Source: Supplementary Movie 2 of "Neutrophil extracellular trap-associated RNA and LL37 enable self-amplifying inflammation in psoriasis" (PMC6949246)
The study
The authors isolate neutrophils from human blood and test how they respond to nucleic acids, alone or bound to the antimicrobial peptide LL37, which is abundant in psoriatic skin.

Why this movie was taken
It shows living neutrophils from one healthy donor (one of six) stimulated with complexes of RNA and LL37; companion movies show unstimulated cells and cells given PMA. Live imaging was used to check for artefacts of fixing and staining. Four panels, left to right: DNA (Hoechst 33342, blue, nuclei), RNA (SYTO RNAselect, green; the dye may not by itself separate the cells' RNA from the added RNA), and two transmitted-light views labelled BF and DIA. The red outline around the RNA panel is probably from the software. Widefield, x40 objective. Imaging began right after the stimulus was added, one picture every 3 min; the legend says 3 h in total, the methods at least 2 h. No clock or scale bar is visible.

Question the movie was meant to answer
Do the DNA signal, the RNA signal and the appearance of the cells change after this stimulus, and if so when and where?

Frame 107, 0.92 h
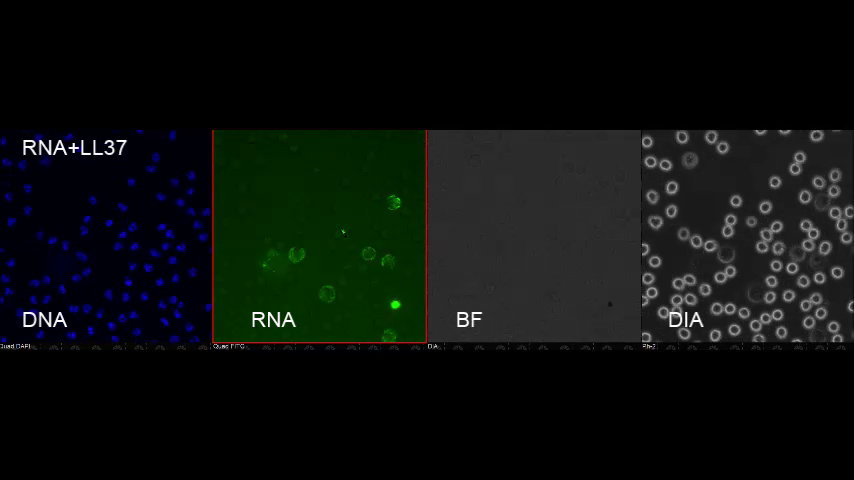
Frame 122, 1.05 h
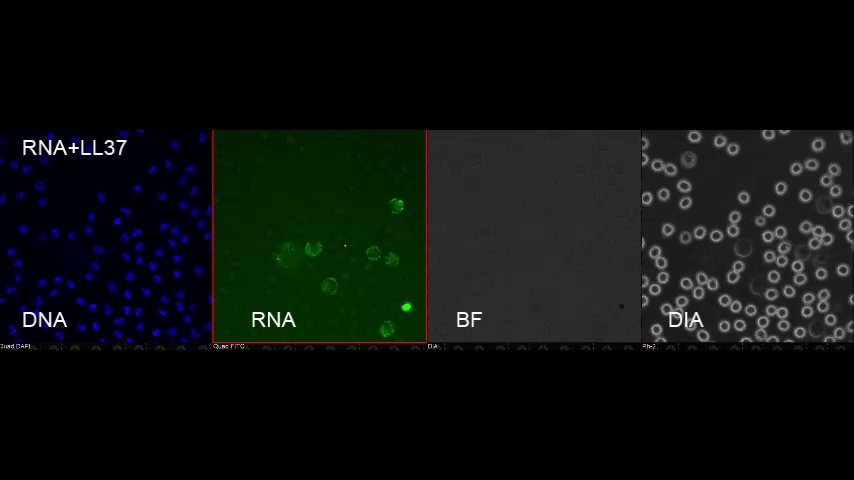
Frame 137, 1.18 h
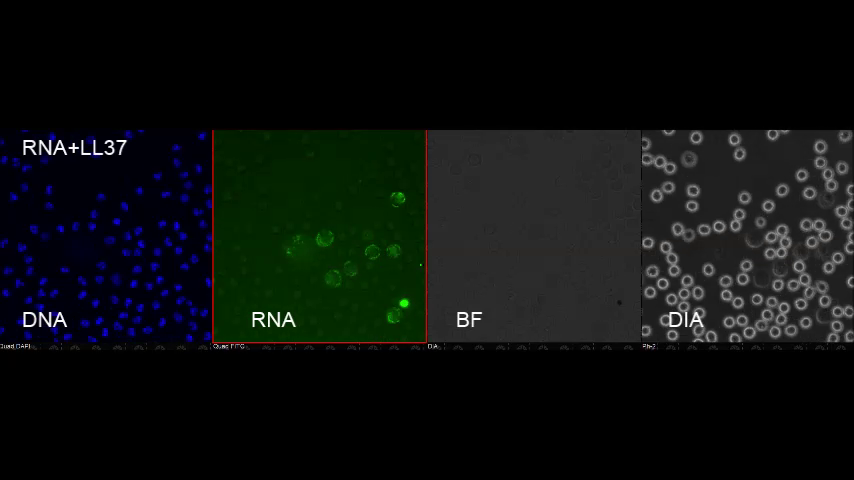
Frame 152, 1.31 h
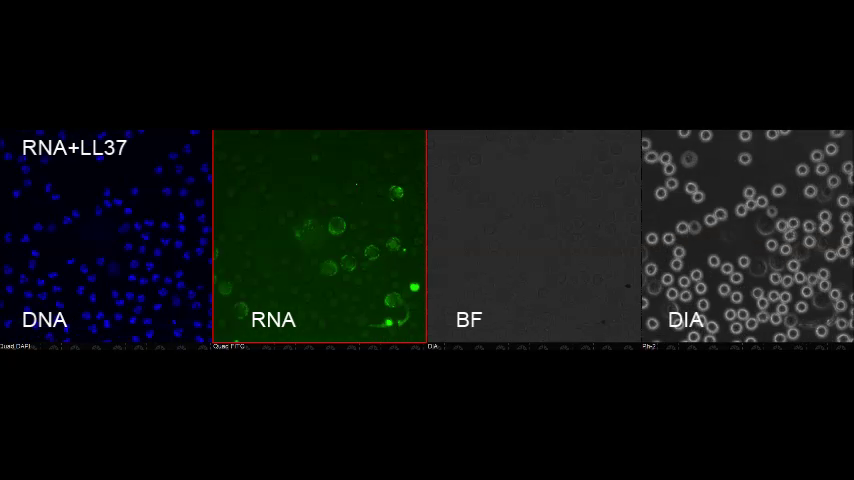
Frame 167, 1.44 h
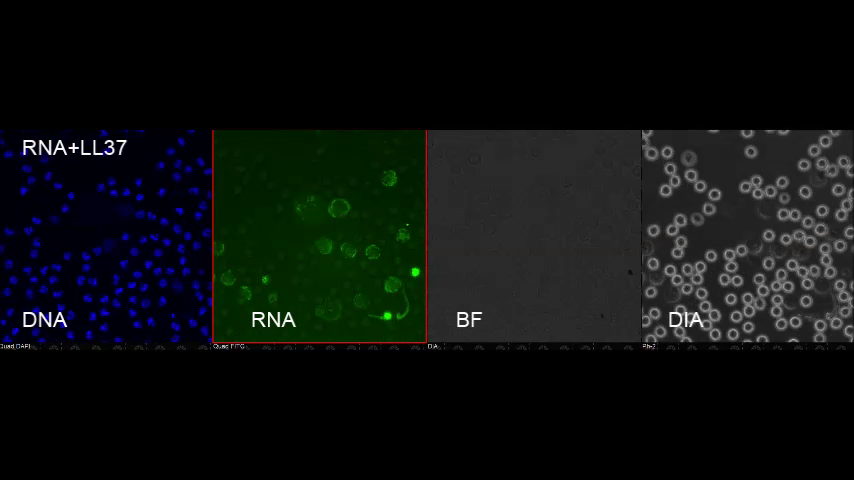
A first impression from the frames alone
Cell-free zones surround the nucleic acid clouds and travel with the first one. Seen: in phase, an empty area without intact cells lies at about the place of the first cloud between roughly 1.18 and 1.57 h and appears to move up with it while cells crowd the borders. A similar dark, empty patch persists to the left of the central cluster at about 2.2-2.6 h, roughly where the drifting second cloud would be. Inference: dispersed chromatin and RNA may form a soft gel that physically excludes cells over an area perhaps larger than the visible haze. If so, phase-empty zones would show invisible NET-like material. Chance gaps in the cell layer are the alternative.

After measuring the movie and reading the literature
Empty patch travels with one DNA-RNA cloud
In one film of human neutrophils given RNA-LL37, two hazy DNA-RNA clouds drift with a patch free of intact cells, but other hazes overlie cells, moving empty patches also arise without a cloud, and whether the clouds keep cells out was not tested.

The decisive tests, beads entering or not and DNase closing the gap or not, cannot be run on a film, and two controls came out against a general claim. What follows is one well-tracked cloud, with cause untested.

In this film human neutrophils given RNA-LL37 burst one after another. Most remain round ghosts; a few disperse into a haze in the DNA and RNA channels. The first reader noticed empty patches around two hazes, one moving with its haze.

The moving patch is there for cloud 1. Between frames 77 and 182 intact nuclei in the field rise from 63 to 125, yet 6 of 8 images have none within 18 px of the cloud; frame 77 has two and 107 has one. Clearance in phase rises from 7 to 20 px, or 5 to 17 px at the exact centre. None of 1047 overlapping shifted tracks was as clear, and points carried with the cells from equally open places closed from 10.8 to 6.7 px, with 2.1%, one single gap, staying as open. Compact lysed cells have near-normal spacing.

It does not generalise. Of five assessable hazes in two stimulated films, three are free of nuclei and two are not; only cloud 1 beats both nulls. Cloud 2 is clear in 5 of the 6 images checked but 9.8% of flow-carried points do as well. The PMA cloud is no clearer than 37% of shifted tracks. In PMA, 6.5% of equally open points both moved and stayed open; in unstimulated cells 23% stayed open in place. So the first reader's refutation test is largely met: gaps of similar persistence occur without clouds.

Two further parts fail. The zone is not larger than the haze, which fades at 17-22 px. And clearance does not simply follow haze size: the half-maximum radius is constant at 15 px from frame 107 while clearance continues to rise. Gaps therefore should not be read as invisible NETs.

The leading account, at about 0.45, is that dispersed chromatin holds together and fills its own footprint while drifting with the cell layer. A travelling chance gap, or chromatin spreading into open space, remain serious rivals. Coherence, softness and exclusion are inferred.

The source paper counts NETs from these films and does not discuss exclusion. The nearest paper opened shows chromatin swelling driving release inside cells; another proposes NET barriers in tissue. What is left is one cloud from one donor, a lead worth a bead-and-DNase experiment, not a finding.

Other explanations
1) Chance or clumping gap that travels with the cells (0.3). For: 6.5% of matched points in PMA move and stay open, 23% in unstimulated cells stay open in place; cloud 2 and the PMA cloud are not beyond this. Against: in the RNA-LL37 film, where cell coverage rises, matched gaps close and only 2.1% match cloud 1, all one void.
2) Chromatin spreads into space already open, so the gap permits the cloud (0.2). For: upper field is sparse; clearance widens after the haze stops widening. Against: clearance was only 5-8 px when the haze first appeared. Not separable here.
3) Wake behind a moving mass (0.05): the largest void lies behind the cloud at frames 167-182, (96,86) and (108,66) against (95,75) and (95,37).
4) Display or focus: compression affects haze, yet nuclei and phase agree on emptiness at cloud 1. Hazes lying above the cells may explain the 2 of 5 that overlap nuclei, but depth was not recorded.

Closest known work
All by passages, not whole papers. Nearest: PMC6138659 (opened), chromatin swelling drives NET release and membrane rupture. Same driver; differs: inside single cells, no neighbour positions.
PMC5056318 (opened): aggregated NETs as a barrier in tissue, with layers devoid of cellular material. Same idea; fixed tissue, two patients.
PMC5529471 (opened): in live imaging released DNA spreads around the neutrophil. Same haze; no neighbour distances.
PMC9800590 (opened): NETs raise fluid viscosity. PMC10980821 (opened): NETs trigger nearby NETs. PMC8298094 (opened): others gather round chromatin-releasing neutrophils. None reports cell exclusion in the passages read.
Left as new: only one tracked cloud whose empty footprint travels and stays open, mechanism untested.

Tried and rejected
Automatic haze detection picked up labels, edges and dead cells, so clouds were hand-placed; jitter of 5 px keeps the trend. Block-matching flow was ambiguous; optical flow raised image correlation from 0.27-0.45 to 0.75-0.84. Linear slope of clearance not significant (15%). My earlier statement that clearance grows with the haze was withdrawn. Fibre-side gap as invisible NET: static, no haze at high gain, unknown. Late phase voids are inflated because lysed cells lose their bright rim. A check returned no output and was split into 41 and 42.

